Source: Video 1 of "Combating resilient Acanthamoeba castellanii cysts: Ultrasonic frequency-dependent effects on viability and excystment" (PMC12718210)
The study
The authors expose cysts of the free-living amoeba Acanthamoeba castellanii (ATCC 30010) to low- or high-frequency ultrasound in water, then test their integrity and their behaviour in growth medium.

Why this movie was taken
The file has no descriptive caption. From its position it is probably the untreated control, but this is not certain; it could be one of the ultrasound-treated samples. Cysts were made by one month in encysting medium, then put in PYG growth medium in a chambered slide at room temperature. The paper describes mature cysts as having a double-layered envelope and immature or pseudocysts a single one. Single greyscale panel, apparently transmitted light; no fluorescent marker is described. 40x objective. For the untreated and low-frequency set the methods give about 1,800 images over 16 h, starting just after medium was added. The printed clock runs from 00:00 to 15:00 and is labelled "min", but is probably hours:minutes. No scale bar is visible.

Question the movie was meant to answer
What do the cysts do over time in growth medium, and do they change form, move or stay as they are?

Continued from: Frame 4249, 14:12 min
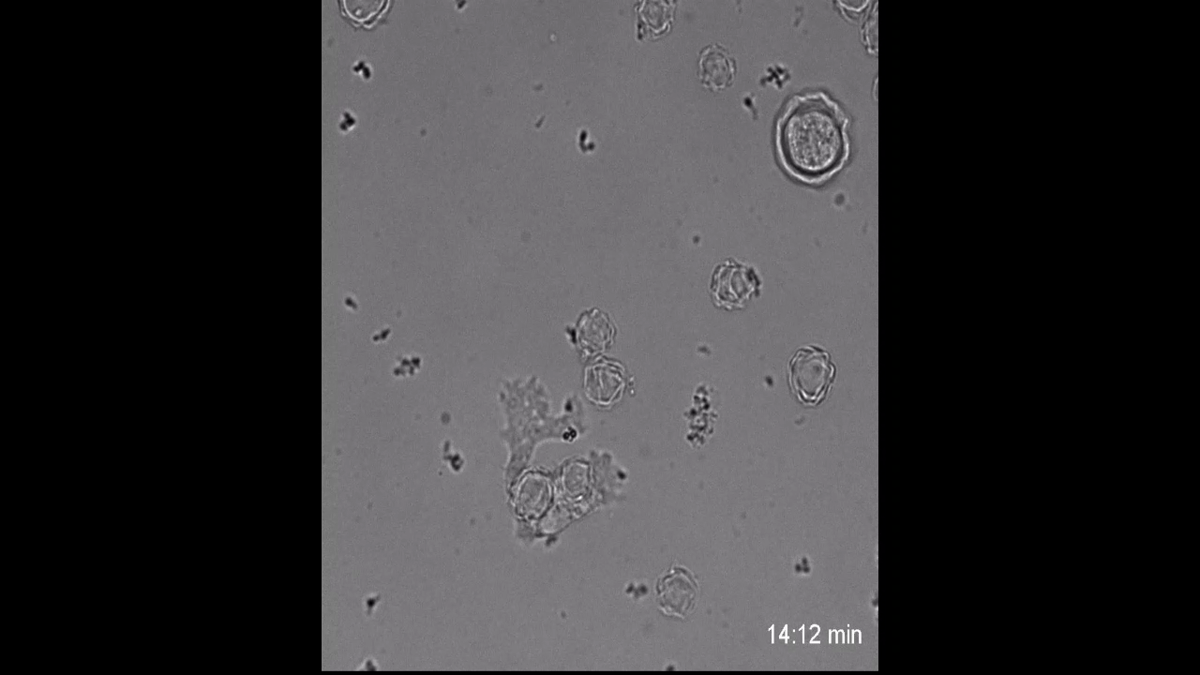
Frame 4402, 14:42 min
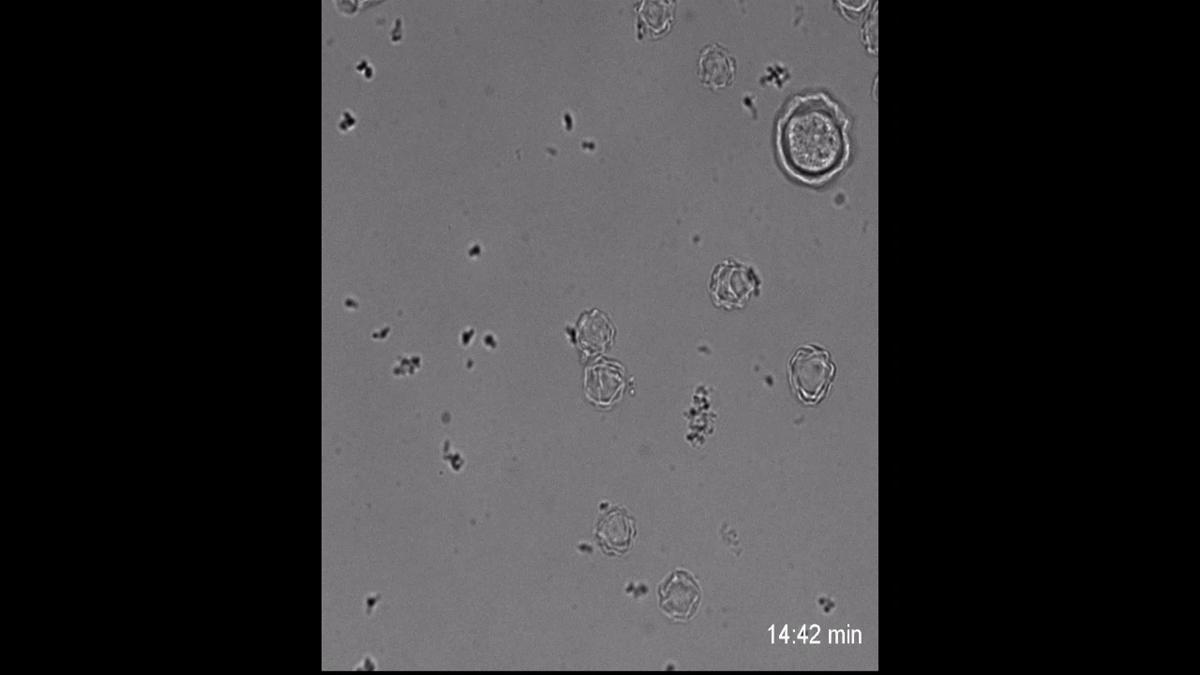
The stalk is gone by 14:15, and two trophozoites crawl apart. One carries both cysts, while the other has only dark particles. The earlier compaction followed by spreading in opposite directions would fit division, with the daughters pulling the bridge apart by traction. Yet each cell now covers about as much glass as the cyst-laden cell's whole body did at 14:03, so either a thick mass has flattened or two amoebae had been lying together. No mitosis is resolved, so both readings stand.

The unladen cell sheds particles from its rear and covers about 4.5 cyst widths from 14:18 to 14:27, roughly 7–8 µm per minute if a cyst is 15 µm and the clock reads hours:minutes. It then stretches and turns, touches the far edge cyst by 14:36, and is nearly out of view with it by 14:42, so it probably tows that cyst away. Its round pale inclusion widens from 14:18 to 14:27, is small at 14:30 and wide again by 14:33. That is what a contractile vacuole filling and emptying would look like in sparse samples.

The other cell drops its smaller cyst by 14:27 and leaves with the larger by 14:39, confirming reversible surface adhesion. Its own, larger inclusion stays nearly constant. The dropped cyst rolls more than its own width, still closed. The large cyst remains unfilled, and no cyst excysts.

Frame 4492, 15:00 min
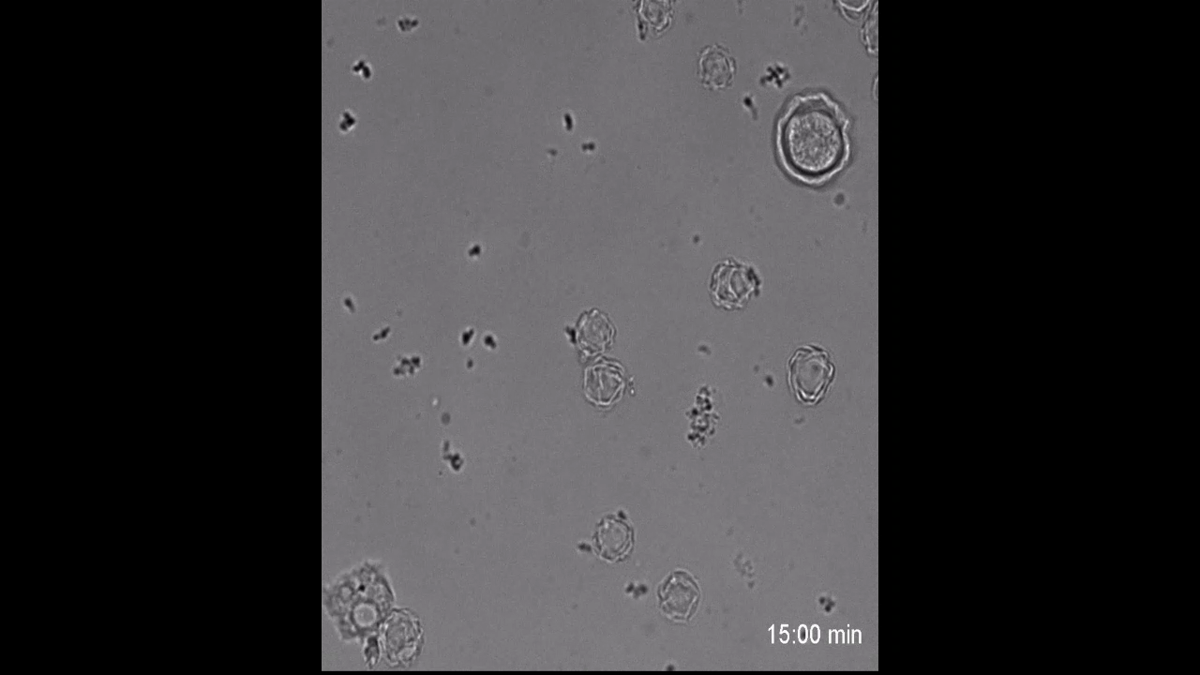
The cyst-laden trophozoite probably returns, and the movie ends with no cyst in view having visibly excysted. A granular, ragged cell edges in by 14:48 and moves about 4.5 cyst widths from 14:51 to 15:00, keeping its earlier pace of roughly 7–8 µm per minute on the same assumptions. It pulls a double-walled cyst like the one carried off earlier, which trails behind it, so the rear adhesion probably persists while the front advances. Its round pale inclusion stays visible from 14:54 to 15:00. Frames three clock units apart could miss a contractile vacuole's filling and emptying. A dark spot within the cell by 15:00 is probably the resting particle it has just reached, engulfed or simply stuck.

The unladen cell and its towed cyst are gone by 14:45. The dropped cyst rolls slightly, its wall closed. The large cyst still shifts granules without filling its gap. Active trophozoites show that the medium can support crawling amoebae, but where they came from and whether these cysts are viable remain unresolved.

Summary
Acanthamoeba survives starvation as a walled cyst. In other work, food prompts viable cysts to reactivate and leave as crawling trophozoites, often slowly: A. castellanii cysts in PYG under air showed minimal excystation even on day 2 (PMC12502773). At 00:00 every cell in view was encysted, most with double walls and pale contents. No cyst in view visibly opened by 15:00. The large cyst, out of view early but back by about 03:12 (or one like it), kept reshuffling granules inside a rounded body that neither grew nor filled its wall.

The active cells came from outside the field. A trophozoite crossed it from 02:00 to 02:18, towing cysts and carrying one away. Others passed at 08:18–08:21, 09:09–09:12 and 10:39–10:42, and probably along the edge at 10:12–10:21. One crossed from 11:51 to 12:18, gathered three resting cysts and shed two it had brought. A loaded one entered at 13:42, and by 14:15 two were crawling apart; one, still towing a cyst, probably returned by 14:48. Nearby debris mostly held still, so they crawled, and the cysts moved because they stuck to them. Otherwise, cysts rested on the glass or rolled passively as closed bodies.

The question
The movie answers this partly. Cysts that stayed in view kept their form: the large cyst's cell body covers nearly the same area from 05:12 to 15:00, and the double-walled pair left together after the first crossing persists to the end. Their movement was passive rolling or towing, as in 02:06–02:18, 12:06–12:15 and 14:03–14:12. Trophozoites show that active amoebae can crawl in this medium, but their origin was never seen; the first appears early for excystment if the clock reads hours:minutes, so some may have come unencysted with the sample. Several cysts, including the smoother-walled one, were carried from view, so their fates are unknown. Staying closed does not prove death, because excystment can take longer, and pale cysts may already be empty. Without a confirmed treatment, the movie cannot show an ultrasound effect.

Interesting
Trophozoites tow, collect and drop closed cysts. At 12:06–12:12 a cyst met at the front ends up at the rear of the advancing cell, as rearward surface flow would do. Reversible adhesion could disperse cysts or gather them near feeding cells. I am confident of the towing and less sure of the mechanism; engulfment cannot be excluded for every item. Labelling walls and amoeba membranes for confocal imaging, then blocking mannose-binding adhesion, would test it.

The large cyst, clearly bigger than its neighbours, changes its granule pattern completely from one image to the next, while the granules of the smoother-walled cyst stayed nearly fixed. It could be an unusually large living cyst stalled before exit, or a dead cell with Brownian granules. I am confident of the changing pattern but not of its cause. Viability dyes, faster imaging, and comparison with killed or ATP-depleted cysts would separate these.

Two trophozoites part at 14:12–14:15 after one mass compacts and spreads. This could be division in a cell still carrying cysts, or two overlapping amoebae separating: each later covers about as much glass as the whole mass did. I am unsure which. Imaging labelled nuclei every few seconds would show whether mitosis comes first.

